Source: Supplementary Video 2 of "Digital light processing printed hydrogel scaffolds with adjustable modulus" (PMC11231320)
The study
The authors 3D print polyacrylamide-alginate hydrogel scaffolds with light, adjust their stiffness afterwards in an iron ion bath, and test them as supports for cultured cardiac and vascular cells.

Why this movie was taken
It films cardiac tissue on a soft printed scaffold (about 16 kPa, no iron bath) with periodic H-shaped grooves: parallel grooves joined by cross-connecting ones. Cardiomyocytes derived from human induced pluripotent stem cells were seeded with fibroblasts at 2:1. Green is EGFP expressed from the AAVS1 locus of the stem cells; it marks the cells and is not a calcium or voltage sensor. A pair of electrodes applied a pulsed, uniform electric field (8 V/cm unless otherwise stated). The label at top left gives a frequency, 0.5 Hz in the first frame and 2 Hz in the last, apparently the applied pulse frequency. The view is a single fluorescence microscope panel. The first frame is very dark, possibly an editing fade. Many frames are repeats. Culture age, real frame interval and scale are not given.

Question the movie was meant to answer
Does the tissue move under the pulsed field, and how does any movement relate to the applied frequency?

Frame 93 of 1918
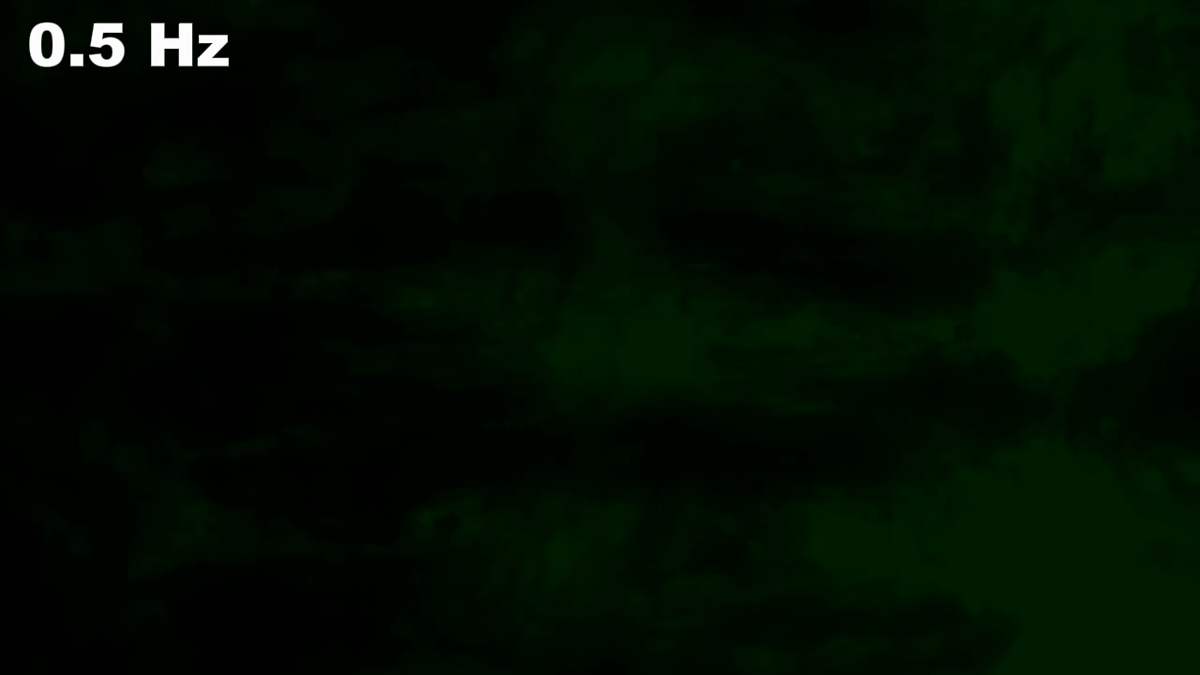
Human stem-cell-derived cardiomyocytes, mixed with fibroblasts, have built a muscle sheet along the grooves of a soft hydrogel. EGFP-marked tissue forms long parallel strands whose fine streaks run with the grooves, so the cells have probably elongated and aligned along them. Bridges of tissue join neighbouring strands, consistent with the cross-grooves of the H pattern, and could carry current and force between them. Dense masses where strands meet are probably thick cell clusters; the gaps hold little labelled tissue, though any fibroblasts lacking EGFP would not show.

In cardiomyocytes generally, a field pulse depolarises part of the membrane and opens sodium channels; the action potential then spreads through gap junctions. Calcium entry triggers sarcoplasmic reticulum release, myosin pulls on actin, and calcium is pumped away so the cell relaxes. A scaffold of about 16 kPa, near the stiffness reported for heart muscle, should yield enough for shortening to appear as tissue displacement.

The experiment asks whether each pulse captures one beat, first at 0.5 Hz, one every two seconds, and whether the tissue still relaxes in time at higher rates. One still cannot separate rest from contraction, and the dimness, possibly an editing fade, says nothing about calcium or viability.

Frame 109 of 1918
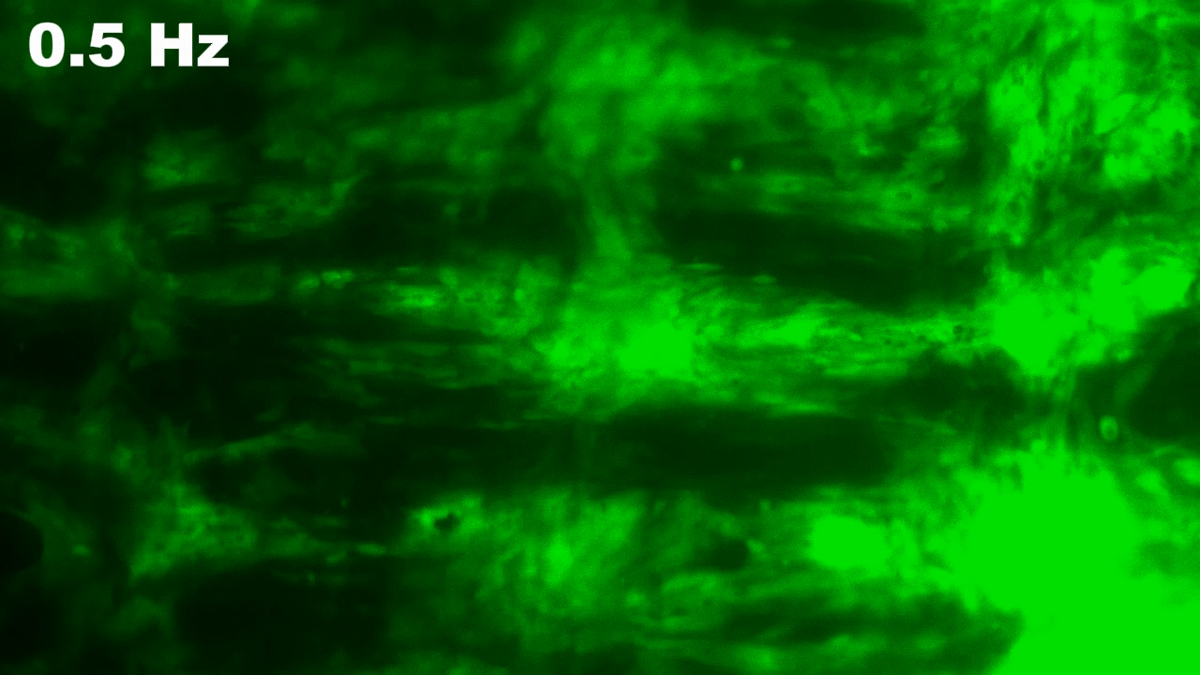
The muscle sheet contracts as the picture fades in: the tissue is already shortening in the first clear frames and is near peak at the end of this interval. The movement is tiny, at most about a thousandth of the width of the view, so it is easily missed by eye. The dense centre of the middle strand slides along the groove toward the upper dense mass, the paired dark holes beside that mass move the opposite way, and the round cell shifts toward the lower mass. Opposed movements mean that the tissue is shortening and not merely drifting. Calcium has presumably risen in these cells and engaged myosin, though EGFP reports neither calcium nor voltage. One beat alone does not show that a pulse started it.

The brightening is an editing fade, as suspected, and not rising EGFP or calcium: the dense masses stay featureless at every level, so they were saturated when recorded and movement inside them is hidden.

Fine EGFP-marked streaks now show between two of these masses, running across the main groove direction. Cells there probably align with the cross-groove and could transmit pull between neighbouring strands.

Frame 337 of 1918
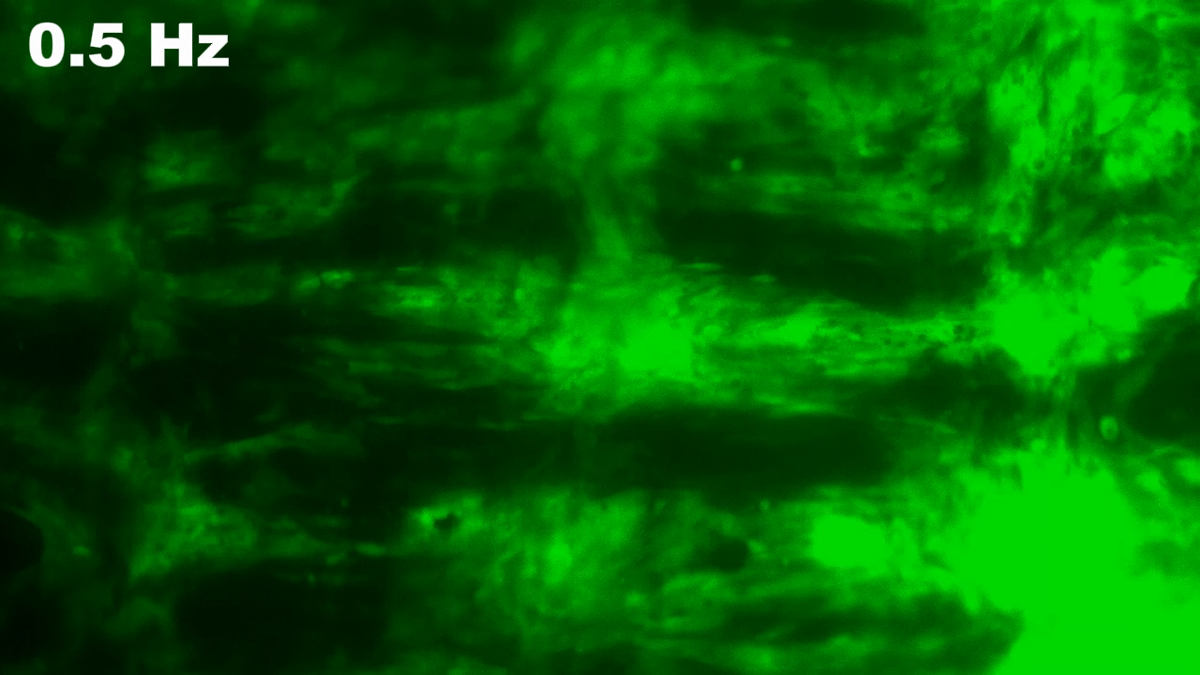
The muscle sheet beats steadily at 0.5 Hz. After relaxing from the first contraction it completes three more, 60 frames apart, which is one per two-second cycle if playback is 30 frames per second. In each, the dense centre of the middle strand moves along its groove by about a thousandth of the view's width while the paired dark holes move toward it, so the distance between them shortens by roughly half a percent. Tissue in the other strands moves within the same moments, as expected if the field excites the whole sheet at once or gap junctions couple it.

The twitch lasts about 0.4 s at half height on that timing, and the strands then lie still for most of the cycle, back at the same length. The cells therefore clear calcium well before the next beat, and the gel and attachments recoil elastically. The regular rhythm at the labelled rate, without extra beats, suggests one beat per pulse; spontaneous beating at this rate remains an alternative until the rate changes.

The slight dimming reaches even the saturated masses and is unrelated to the beats, so it is not EGFP loss.

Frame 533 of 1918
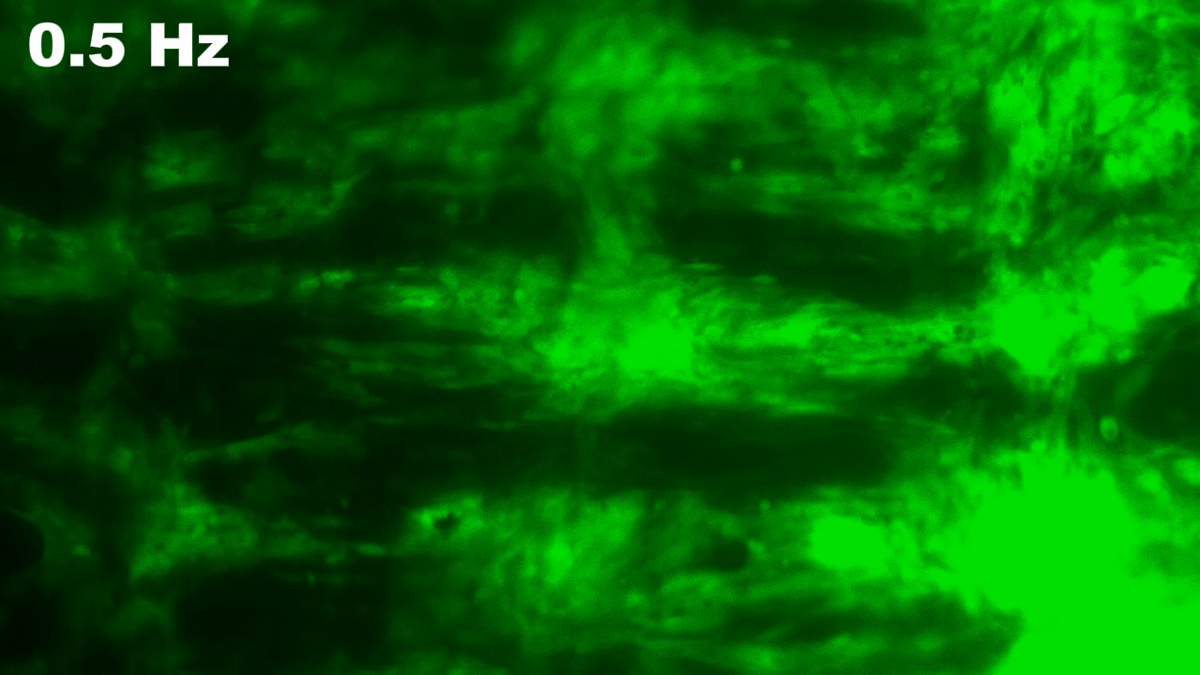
The muscle sheet keeps its 0.5 Hz rhythm, with four more beats about 60 frames apart and the last near its peak as the interval closes. Tissue gathers toward the dense centre of the middle strand and toward the lower mass, carrying the round cell about half as far as the strand centre moves. Each beat repeats the same pattern, so the same cells are probably excited together each time.

The silence between beats is informative. These cells add no spontaneous beats during rests of well over a second, so their own rhythm, if any, is slower than the label rate or suppressed by it. The strands return to the same length, which argues against calcium overload or contracture.

The excursion is small although every beat is clear. Anchorage to the gel, fibroblasts that do not shorten actively with each beat, and strands pulling on each other through bridges probably all limit it; their shares cannot be told apart here. The field direction is unknown.

Overall brightness rises again, saturated masses included, out of step with the beats, so it is an imaging or editing fluctuation.

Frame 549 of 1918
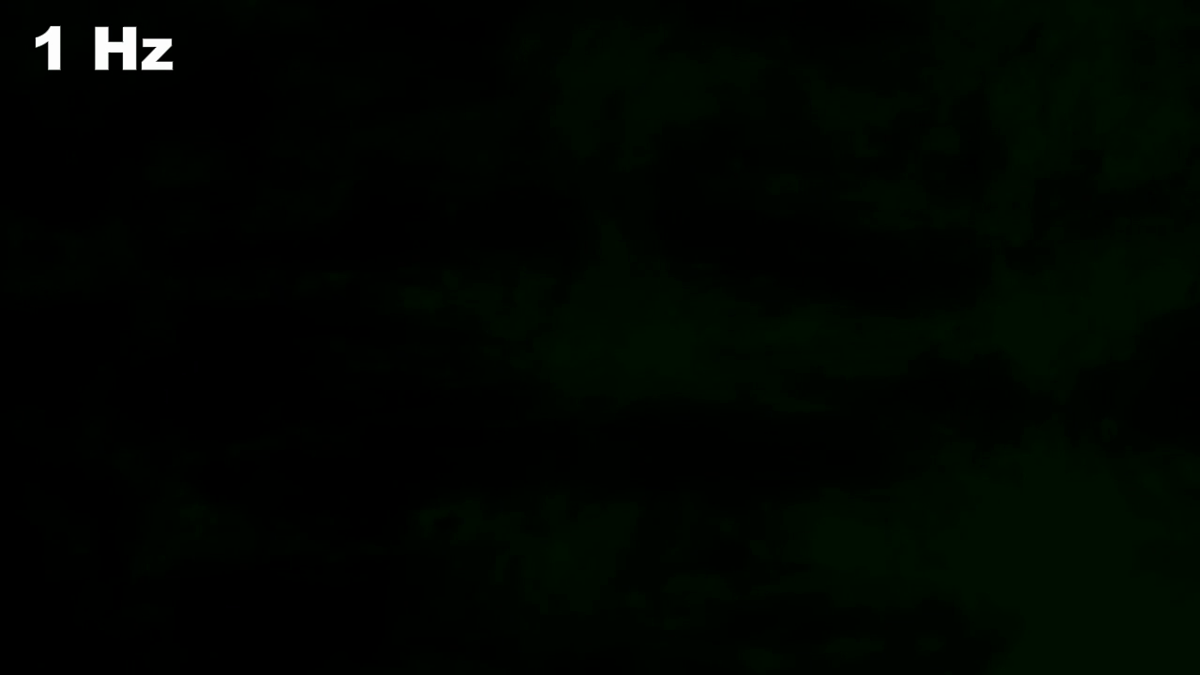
The muscle sheet relaxes from a beat just as the 0.5 Hz segment fades out: the strand centre and round cell slide back most of the way while they are still legible. The label then reads 1 Hz over the same tissue, so its cells can serve as their own control. The darkness is an editing fade, because the 0.5 Hz label dims with the tissue, and it carries no news of EGFP or viability. The cut also hides how long the cells had to adapt to the new rate.

The eight or so beats seen at 0.5 Hz set the test. If each pulse captures a beat, the cells now have one second instead of two to repolarise, clear calcium and relax, and twitches should come 30 frames apart instead of 60. Stem-cell-derived cardiomyocytes are generally immature, with slow calcium handling, but engineered tissues made from them can often follow 1 Hz. If the beating were only spontaneous, its rhythm should not change with the label. The last, very dim frame cannot show whether the tissue is contracting.

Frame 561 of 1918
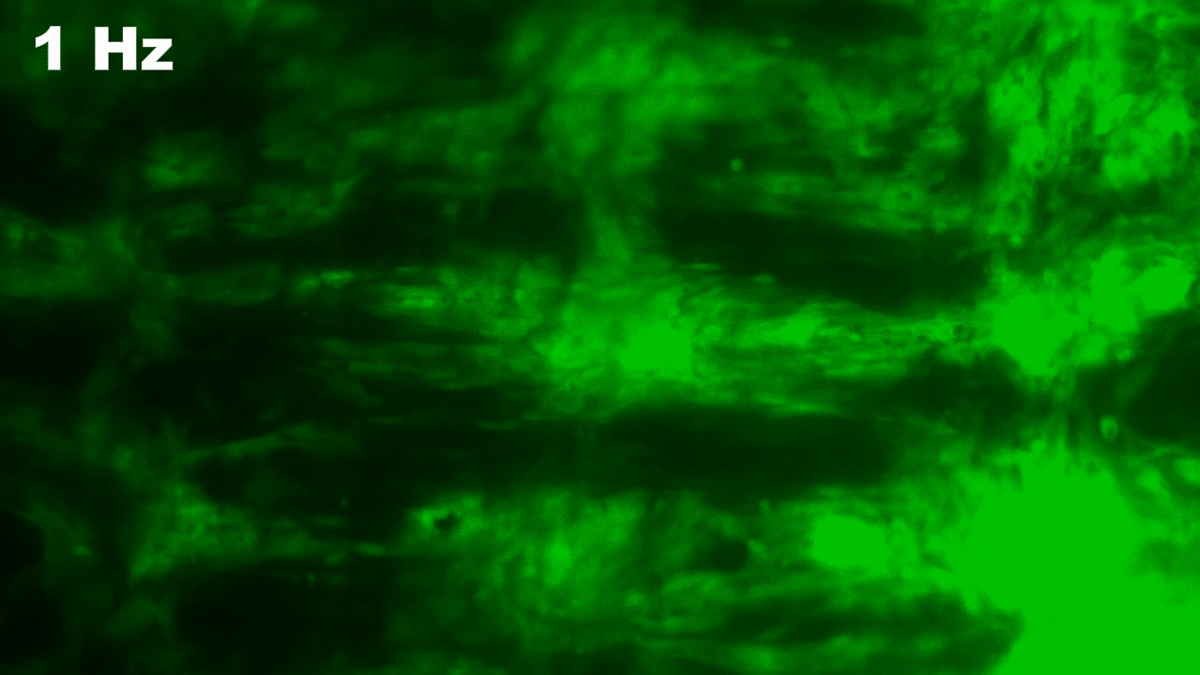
The muscle sheet is caught in a beat as the 1 Hz segment fades in. The middle strand's centre and the tissue around the lower mass are displaced in the same pattern as at 0.5 Hz in the first legible frames, and by the end of the interval they have almost returned. The twitch again relaxes within a few tenths of a second if playback is 30 frames per second, so calcium removal remains brisk.

The brightening is the edit reversing, since the saturated masses rise evenly with everything else, so it says nothing about EGFP or calcium. The restored detail confirms that this is the same tissue, with its strands and bridges intact, and the faster rate has not left it visibly shortened.

One beat cannot give a rhythm, so whether the cells follow 1 Hz is still open.

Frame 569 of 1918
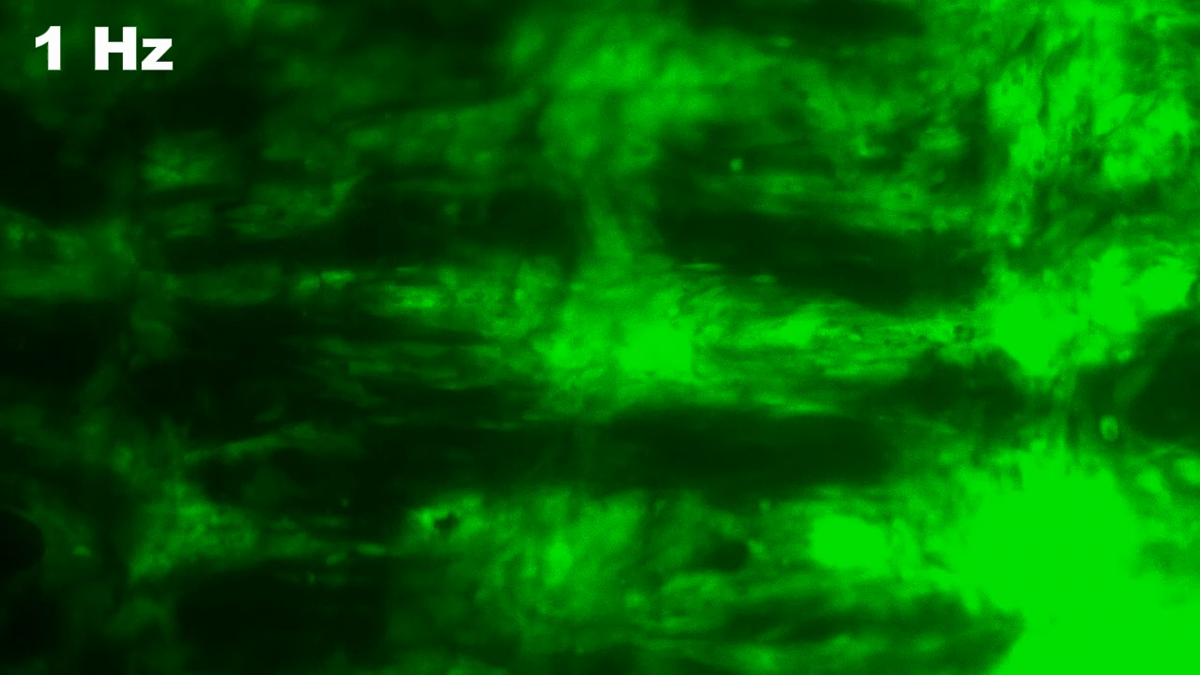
The muscle sheet finishes relaxing and settles into diastole as the fade-in ends at 1 Hz. The strand centre, the paired dark holes and the round cell make the last small part of their return and then stay put, as expected when calcium has been pumped back and few cross-bridges still cycle. The brightening is the edit, because it lifts the saturated masses along with everything else.

These eight frames cover only about a quarter of a one-second cycle if the movie plays at 30 frames per second, and they follow directly on the beat seen during the fade-in, so stillness is what pacing at this rate predicts. This sharp resting view also gives a reference: the next captured beat should pull the same landmarks toward the dense strand centre and the lower mass and let them return.

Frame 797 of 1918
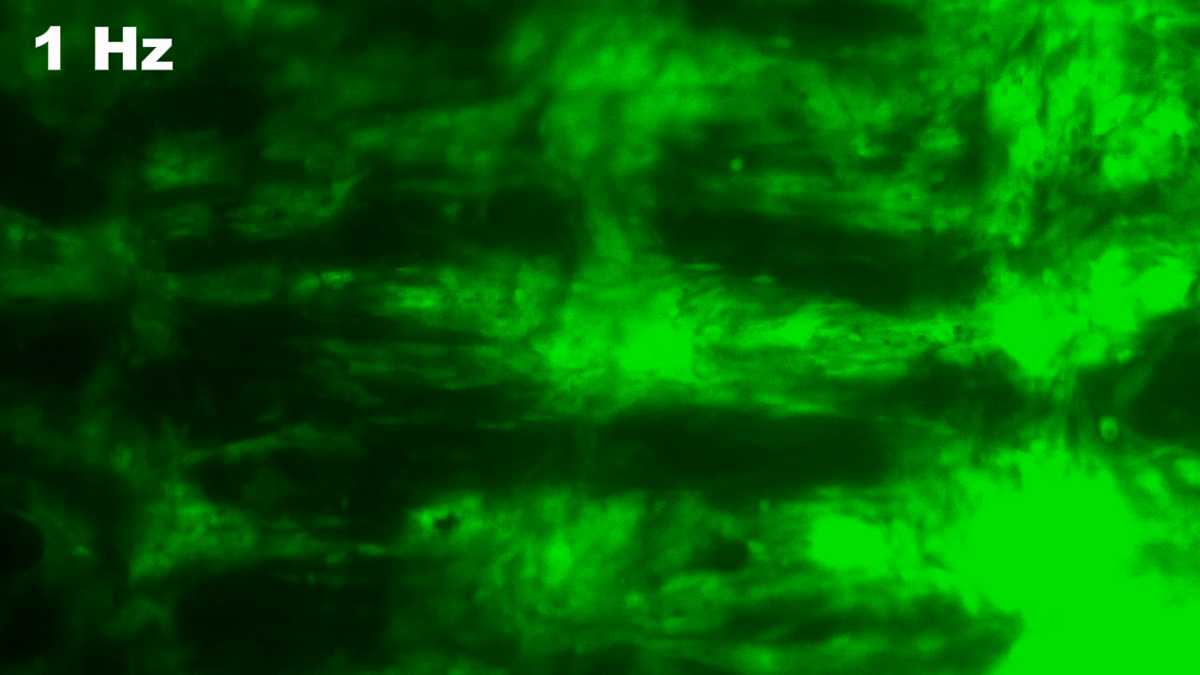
The muscle sheet follows the faster rate: it now beats eight times in this interval, about 30 frames apart, twice as often as at 0.5 Hz. This doubling with the label is the best evidence so far that the field pulses drive the beats, because cells on a rhythm of their own would have no reason to change with it. The spacing fits one beat per second at 30 frames per second.

The pattern matches the slower rate. Tissue gathers toward the dense centre of the middle strand and toward the lower mass, the paired dark holes move against the strand centre, and the movement is about as large, at roughly a thousandth of the view's width. The cells therefore recover their sodium channels and enough releasable calcium within one second to give a nearly full twitch.

Between beats the strands return to rest for about half the cycle, with no visible contracture. EGFP shows only the movement; the action potential and calcium release behind it are inferred.

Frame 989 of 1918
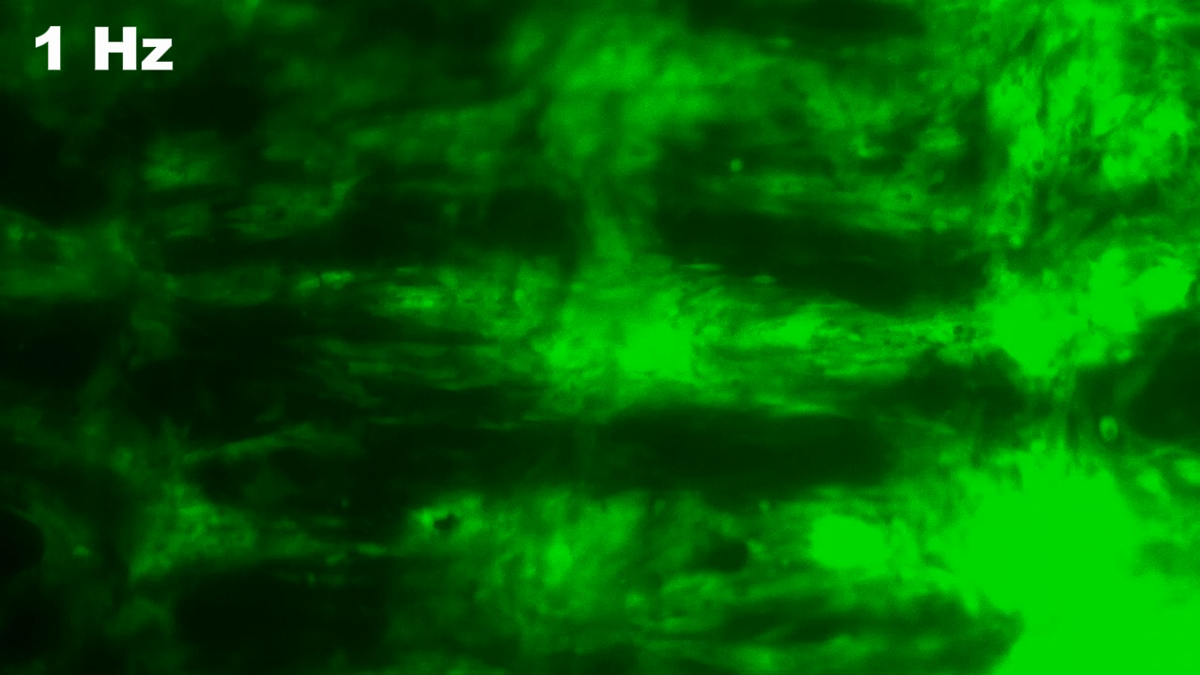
The muscle sheet holds its 1 Hz rhythm, with six more beats about 30 frames apart and none missed. Capture is therefore stable over many cycles and not a brief response to the change of rate. The dense centre of the middle strand makes nearly the same excursion each time, so no progressive fall in shortening shows.

The beats shift the landmarks by only about a thousandth of the view's width or less, but the whole network moves together, including strands far from the dense masses. Such synchrony fits a uniform field exciting many places at once, helped by gap junctions; the sampling is too coarse to show whether a wave spreads.

The view also drifts slowly and mostly as a whole, which is focus or stage movement and not shortening. The strands relax fully enough to leave a flat rest between twitches, so calcium removal and the recoil of cells and gel keep up at this rate. The small dimming also reaches the saturated masses, so it is not a cell response.

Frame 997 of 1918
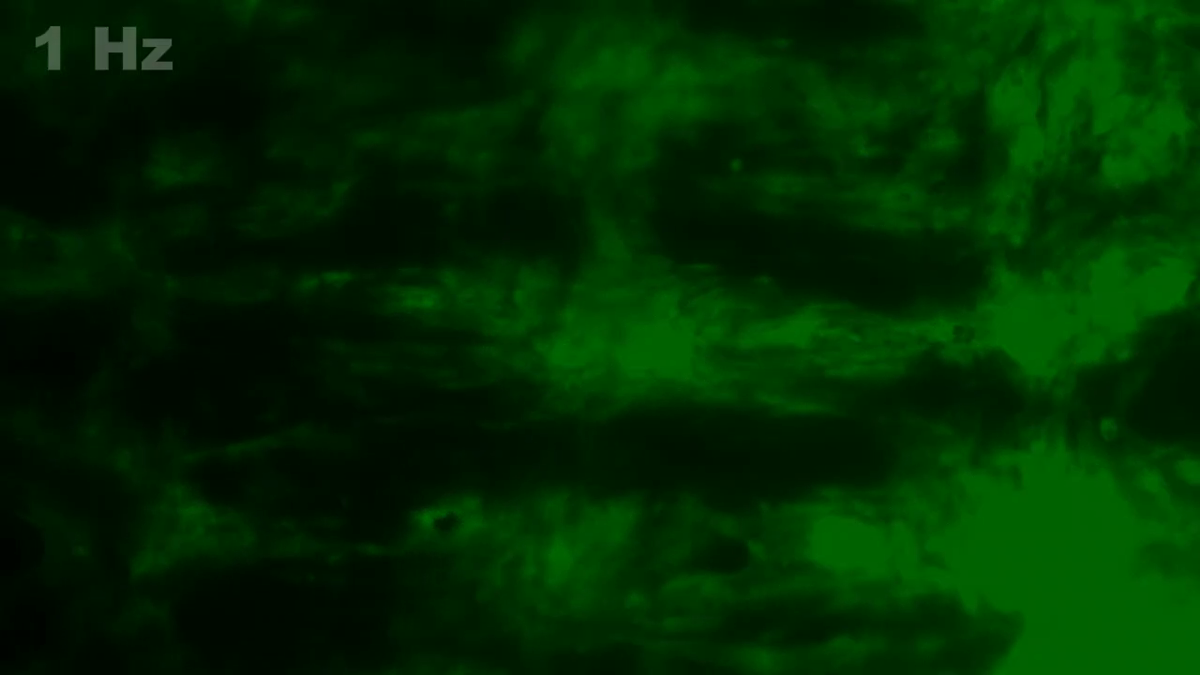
The muscle sheet starts another beat as its 1 Hz segment fades out. The middle strand's centre and the tissue around the lower mass are moving into the contracted position, about 30 frames after the previous beat, just when one-to-one capture predicts. The cells have thus followed the field to the end of the segment.

The label dims together with the tissue, so the darkening is an edit and not a loss of EGFP, and it increasingly hides the faint streaks between the masses.

The strands rested at steady length between the 1 Hz beats, so the cells clear enough calcium each second to relax, and the gel and cell attachments show no lasting stretch. The doubled beat rate relative to 0.5 Hz leaves little doubt that movement is tied to the field over this range.

